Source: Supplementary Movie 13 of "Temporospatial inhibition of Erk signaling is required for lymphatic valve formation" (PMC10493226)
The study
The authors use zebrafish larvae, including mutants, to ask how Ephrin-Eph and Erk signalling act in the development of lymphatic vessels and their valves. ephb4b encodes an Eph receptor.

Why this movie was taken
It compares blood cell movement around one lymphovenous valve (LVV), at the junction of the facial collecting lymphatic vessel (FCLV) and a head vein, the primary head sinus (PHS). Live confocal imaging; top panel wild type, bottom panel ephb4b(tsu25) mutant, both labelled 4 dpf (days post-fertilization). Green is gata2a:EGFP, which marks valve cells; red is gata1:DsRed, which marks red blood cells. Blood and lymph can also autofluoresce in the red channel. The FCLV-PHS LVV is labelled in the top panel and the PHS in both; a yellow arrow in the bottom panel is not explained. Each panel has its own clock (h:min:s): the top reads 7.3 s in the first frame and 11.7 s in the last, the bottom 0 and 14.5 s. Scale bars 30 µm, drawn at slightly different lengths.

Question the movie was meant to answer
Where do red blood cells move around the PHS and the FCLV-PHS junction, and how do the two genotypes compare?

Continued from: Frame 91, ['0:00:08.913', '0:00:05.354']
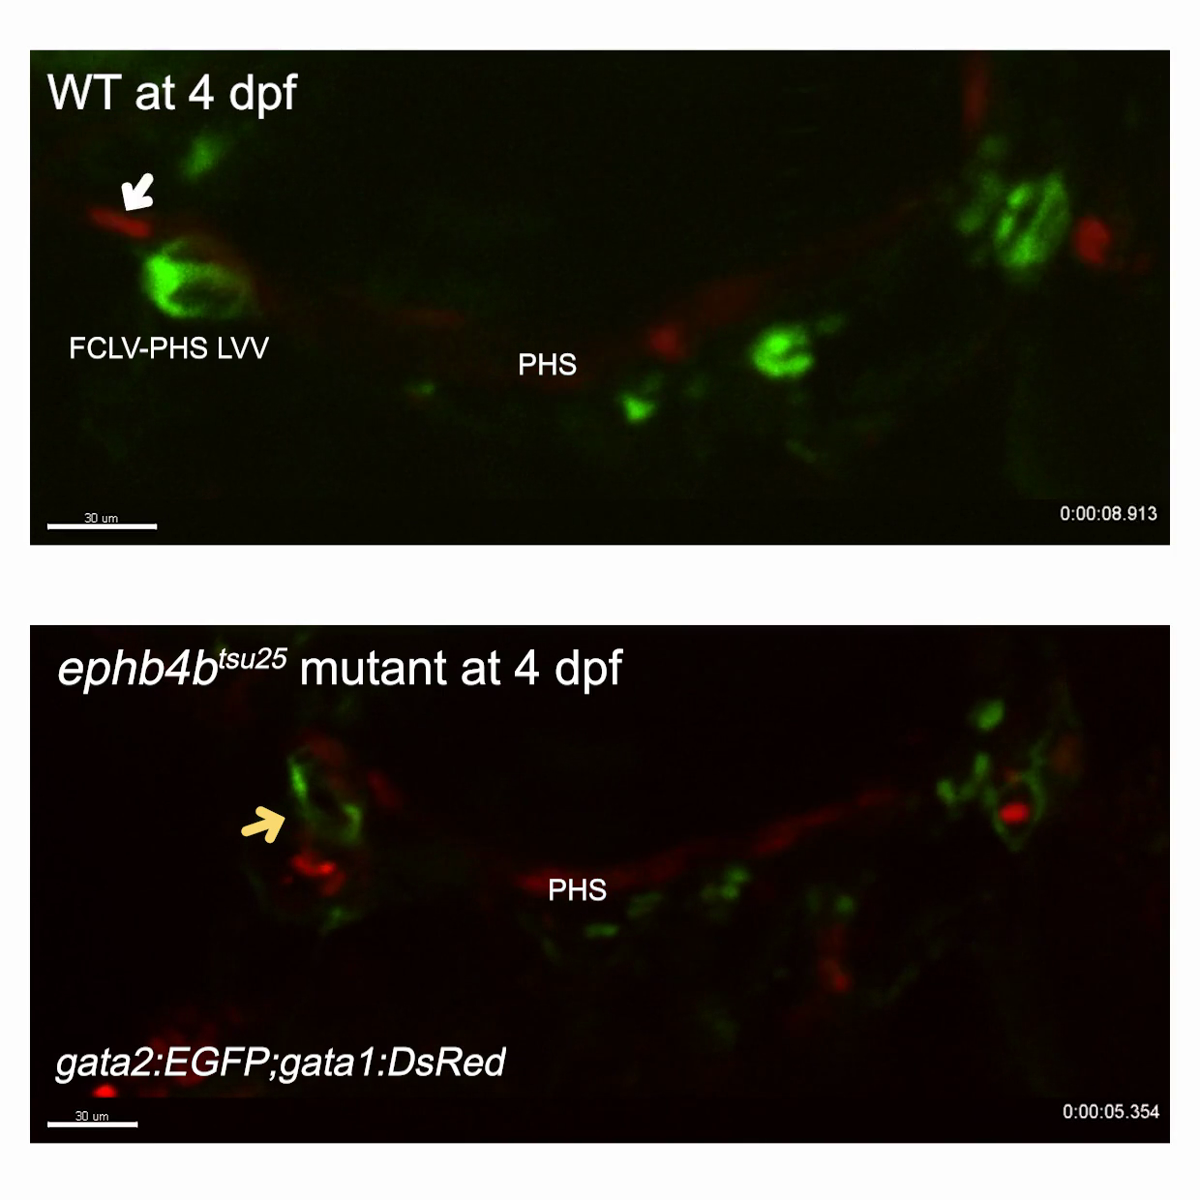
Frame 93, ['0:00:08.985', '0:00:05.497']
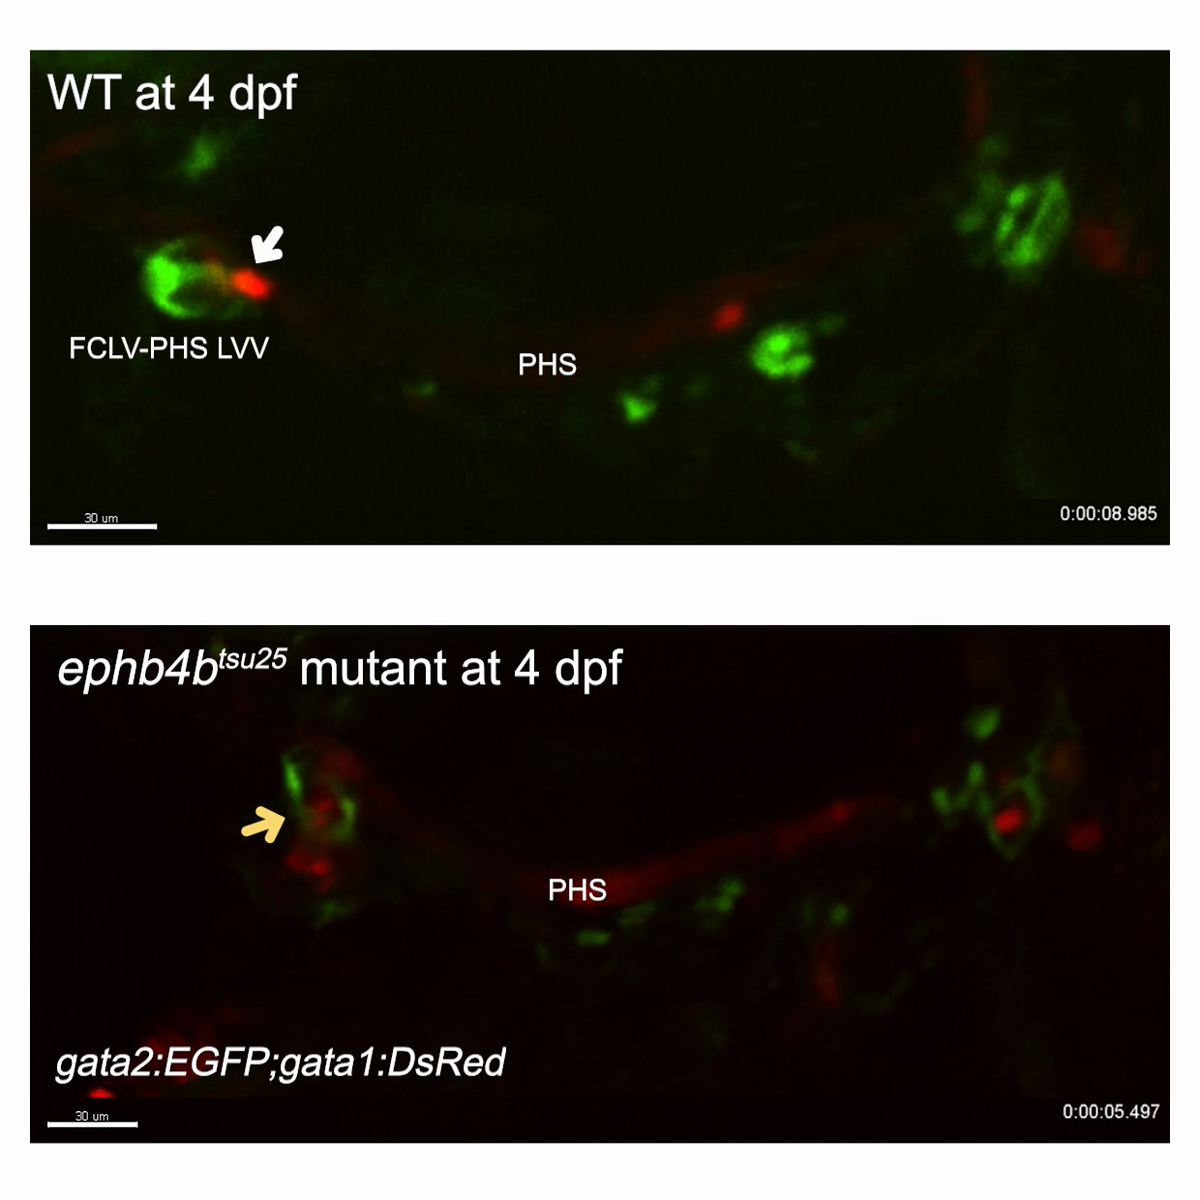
In wild type, venous blood carries the second red cell around the valve without visibly letting it through. The arrowed cell covers about 40 µm in 0.07 s, from the cup's outer rim to its PHS-facing mouth, near where the first cell paused. Its leading end is broad and bright, with a tail drawn back across the cup's upper edge, as expected for a cell still moving quickly while it is scanned. Its DsRed overlaps the rim, but the rest of the hollow stays clear, which suggests the rim path is the regular venous route, though one time step hides the track between.

In the ephb4b mutant, red cells enter the hollow again while others remain in the pocket. A bright cell sits beside the strips on the venous side at 5.43 s, and DsRed appears between them at 5.50 s as PHS blood smears into a stream. It could be the same cell pushed inward, but EGFP structures all along the PHS shift about 3 µm too, so focus may contribute. The pocket dims without emptying.

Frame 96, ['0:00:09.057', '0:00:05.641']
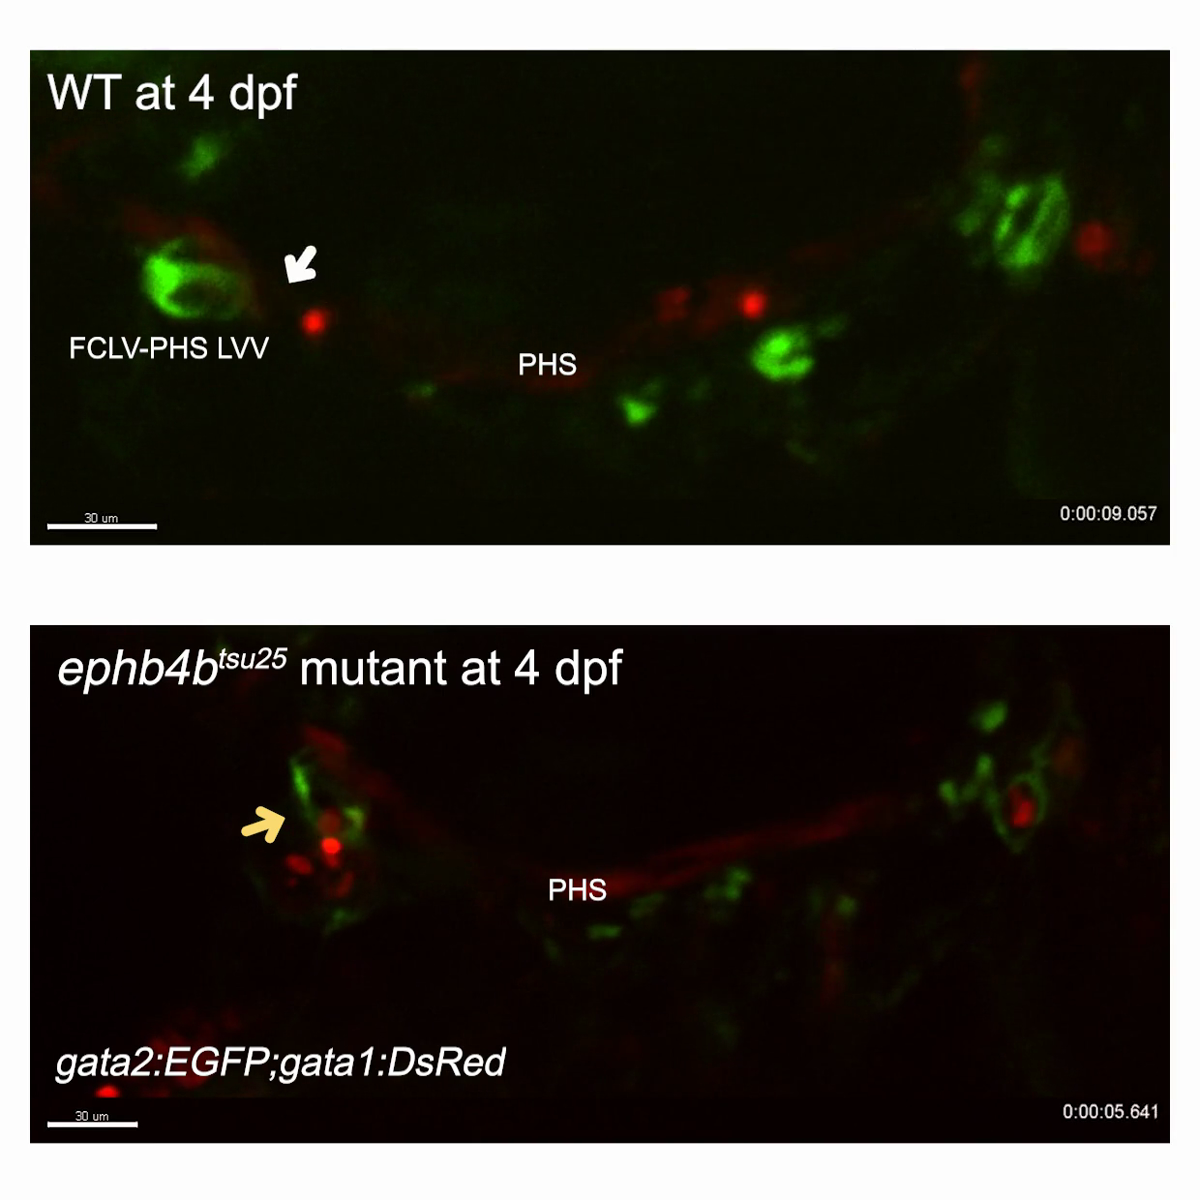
In the ephb4b mutant, a red cell probably passes through the valve from the venous side again, repeating the event at 4.34-4.48 s. At 5.57 s a bright, elongated DsRed signal lies in the gap between the EGFP strips, with a column of red cells behind it. By 5.64 s a compact bright cell sits about 5 µm farther on, at the pocket's mouth, with a dimmer one behind it in the gap, while the upper hollow clears. Cells already in the pocket remain, so this looks like inflow added to a retained population, perhaps driven by venous pressure while PHS blood streams fast. The EGFP structures had jolted by about 3 µm at 5.50 s and returned by 5.57 s, but they stay still during the passage itself, so moving focus explains it poorly. The cell's identity is inferred across one step.

In wild type, the second red cell leaves the junction, covering about 22 µm in 0.07 s into the PHS. More blood follows along the outer rim, and the hollow stays free of distinct red cells.

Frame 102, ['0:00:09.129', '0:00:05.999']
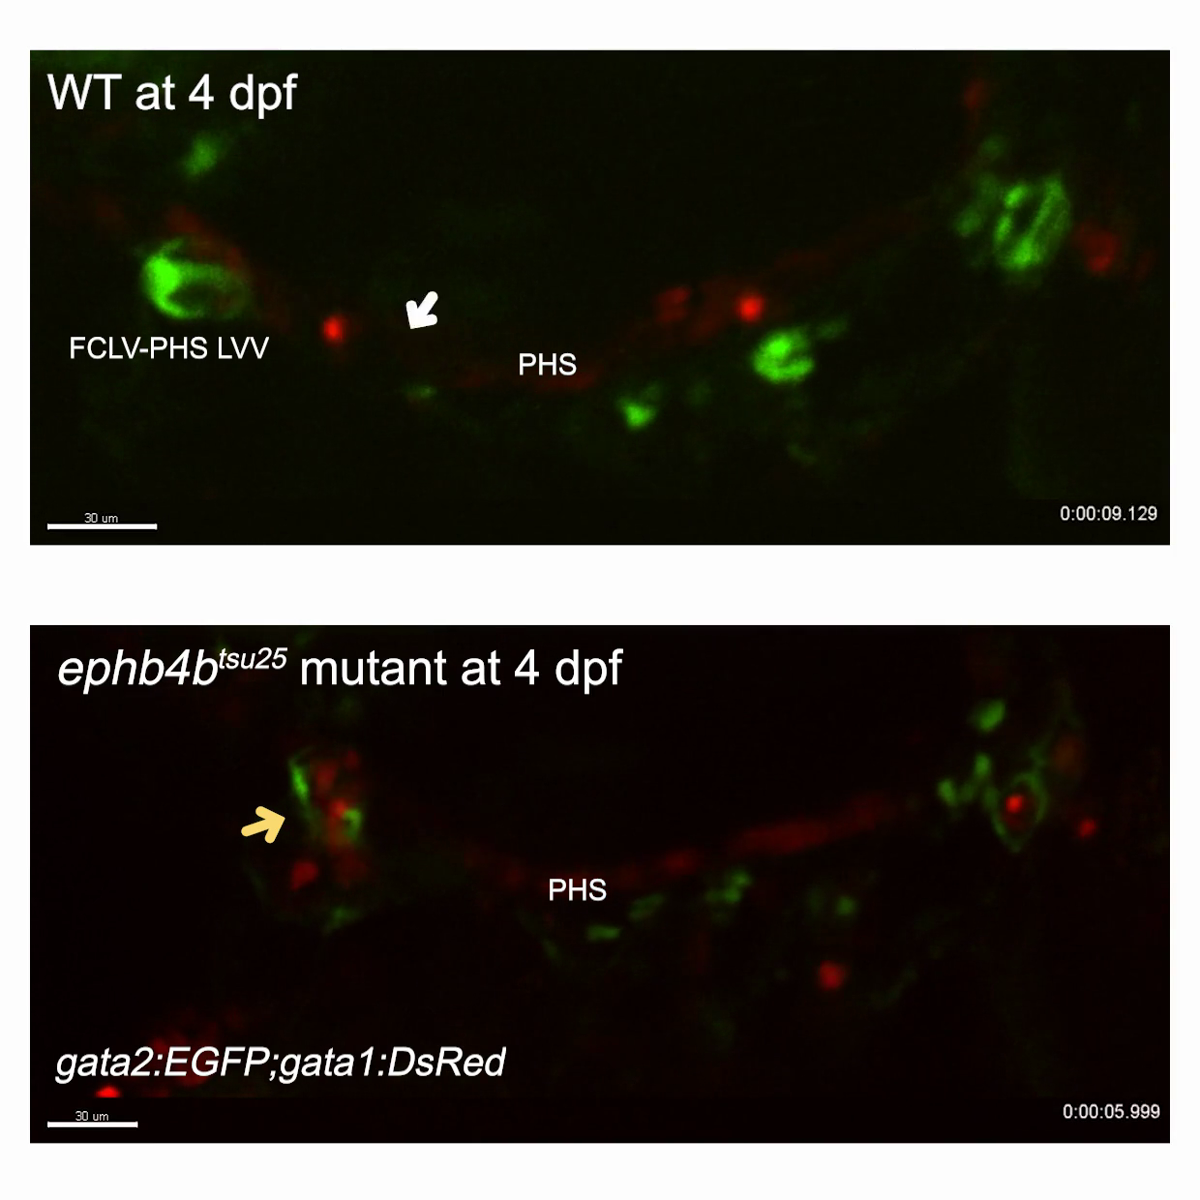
In the ephb4b mutant, red cells gather again between the valve strips, and the cell that seemed to have passed inward may be slipping back. The bright DsRed cell stays at the pocket's mouth until about 5.86 s, when another cell reaches the venous side of the hollow. The signal then stretches through the gap at 5.93 s. By 6.00 s the mouth has dimmed, several cells fill the hollow, and fewer distinct ones remain in the pocket. The PHS stream breaks into separate cells over the same period, so falling venous pressure could let cells rock back, although fresh inflow could also fill the hollow. The strips barely shift, so focus is a weaker explanation.

In wild type, the second red cell now slows, advancing only about 6 µm in 0.07 s in the vein just beyond the cup. Another PHS cell nearly stalls at the same time, so both are probably caught in the slow phase between heartbeats, while the valve hollow stays clear.

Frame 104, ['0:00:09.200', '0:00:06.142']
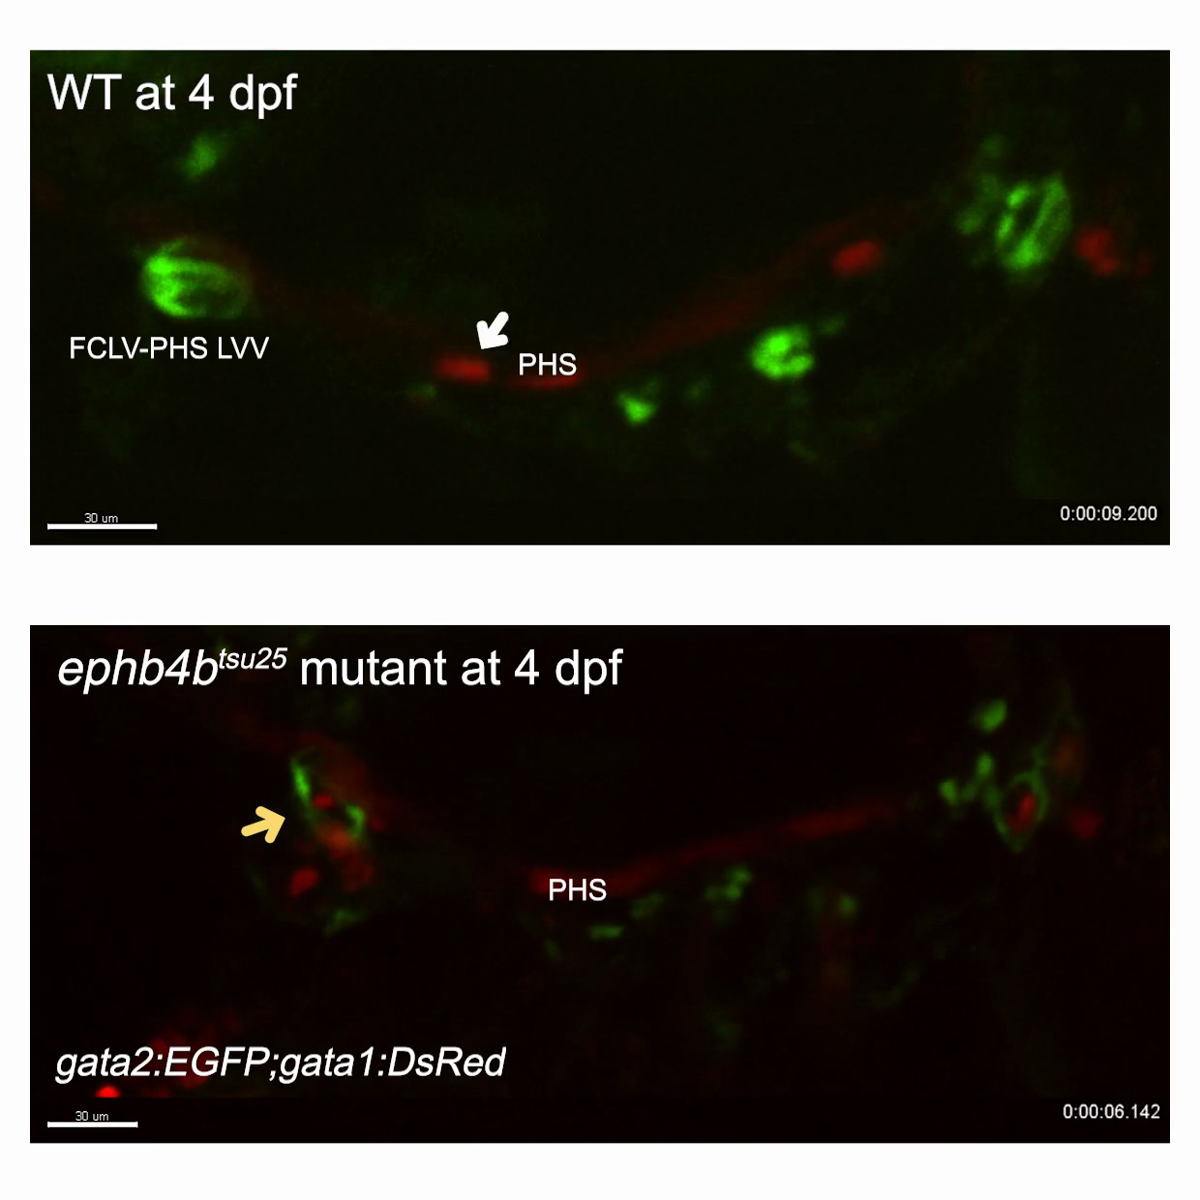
In wild type, a new pulse probably sweeps the second red cell from the junction into the main PHS current: it covers about 37 µm in 0.07 s after 5 µm in the previous step, and its DsRed signal stretches along the vein. The nearly stalled PHS cell probably jumps ahead by a similar distance. At the same time, the valve's EGFP strands converge, so the open mouth now looks almost closed, while other EGFP structures hardly move. Leaflets shutting as venous pressure rises would explain this, though a local focus change could too. The hollow stays free of red cells.

In the ephb4b mutant, the PHS also surges into a smooth stream by 6.14 s, but the strips do not close. A bright cell sits between them at 6.07 s, a smaller spot remains there at 6.14 s, and pocket cells hold their places, with no clear crossing. The stream passes along the upper, venous side of the strips, so some cells I placed "in the hollow" were probably just passing in the vein.

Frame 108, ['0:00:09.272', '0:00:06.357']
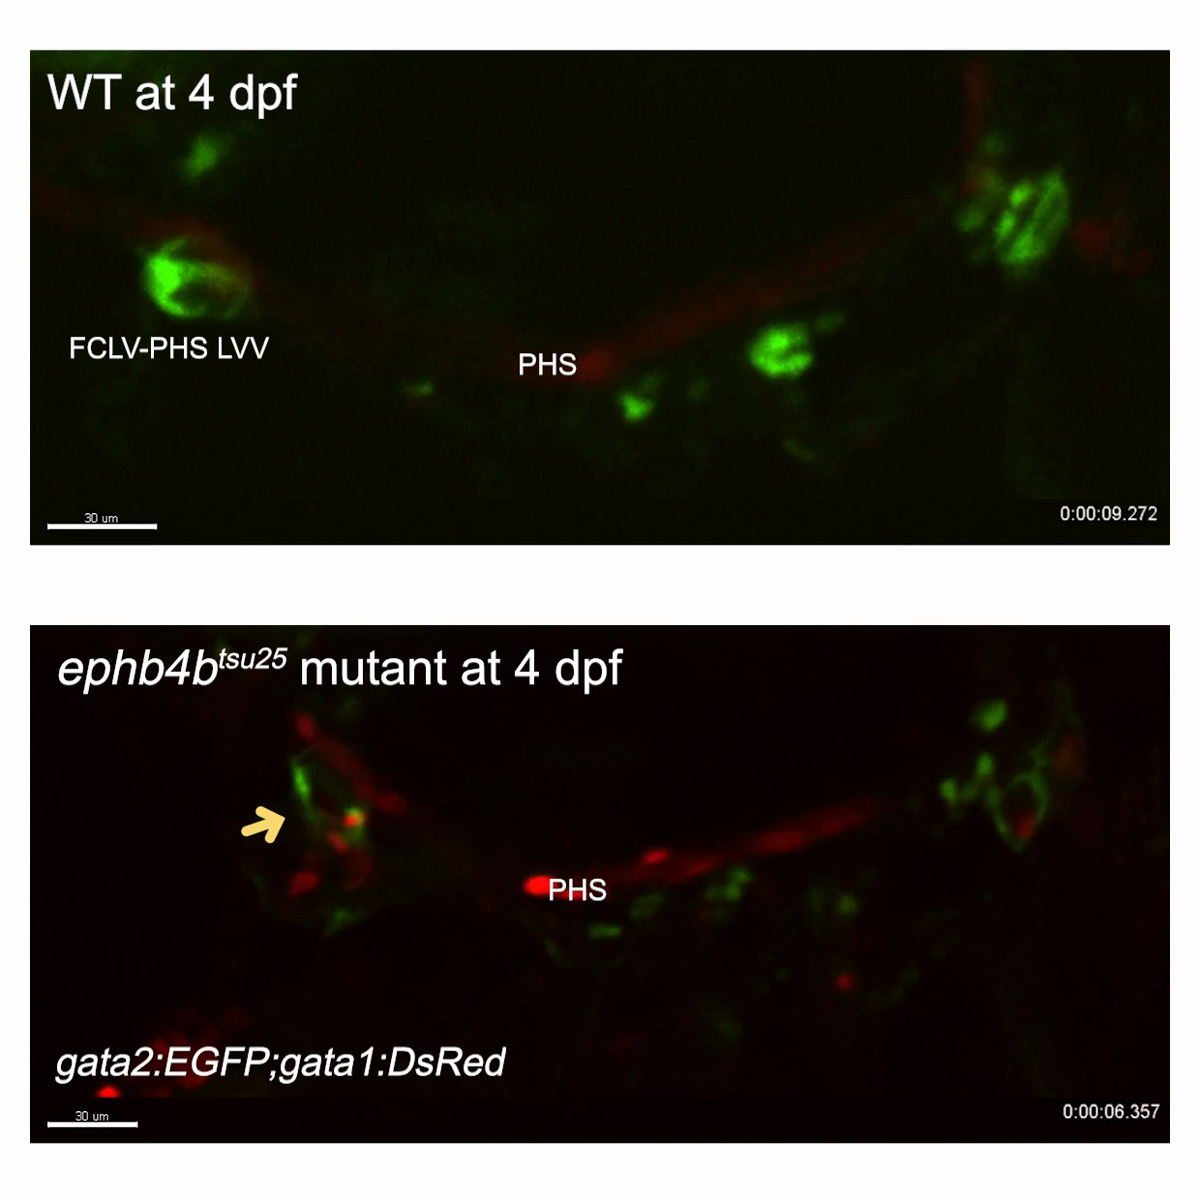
In the ephb4b mutant, a red cell probably slips through the valve's edge from the vein, this time along one of the two EGFP strips. A bright DsRed cell sits at the strip's venous tip at 6.21 s. By 6.29 s bright signal lies elongated about 6-7 µm farther in, with another cell behind it. It then rounds up against the strip at 6.36 s without reaching the pocket, so entry is incomplete, and its identity across one step is inferred. The strips hardly shift, while cells deep in the pocket hold their place and PHS blood resolves into separate cells, probably as flow slows.

In wild type, fast venous flow carries both previously visible PHS cells out of recognition within 0.07 s, leaving a blurred stream. The valve's EGFP strands part again around a clear hollow even though blood still streams, so my suggestion that they shut with rising venous pressure is weakened; rapid leaflet flutter or a focus change fits equally well.

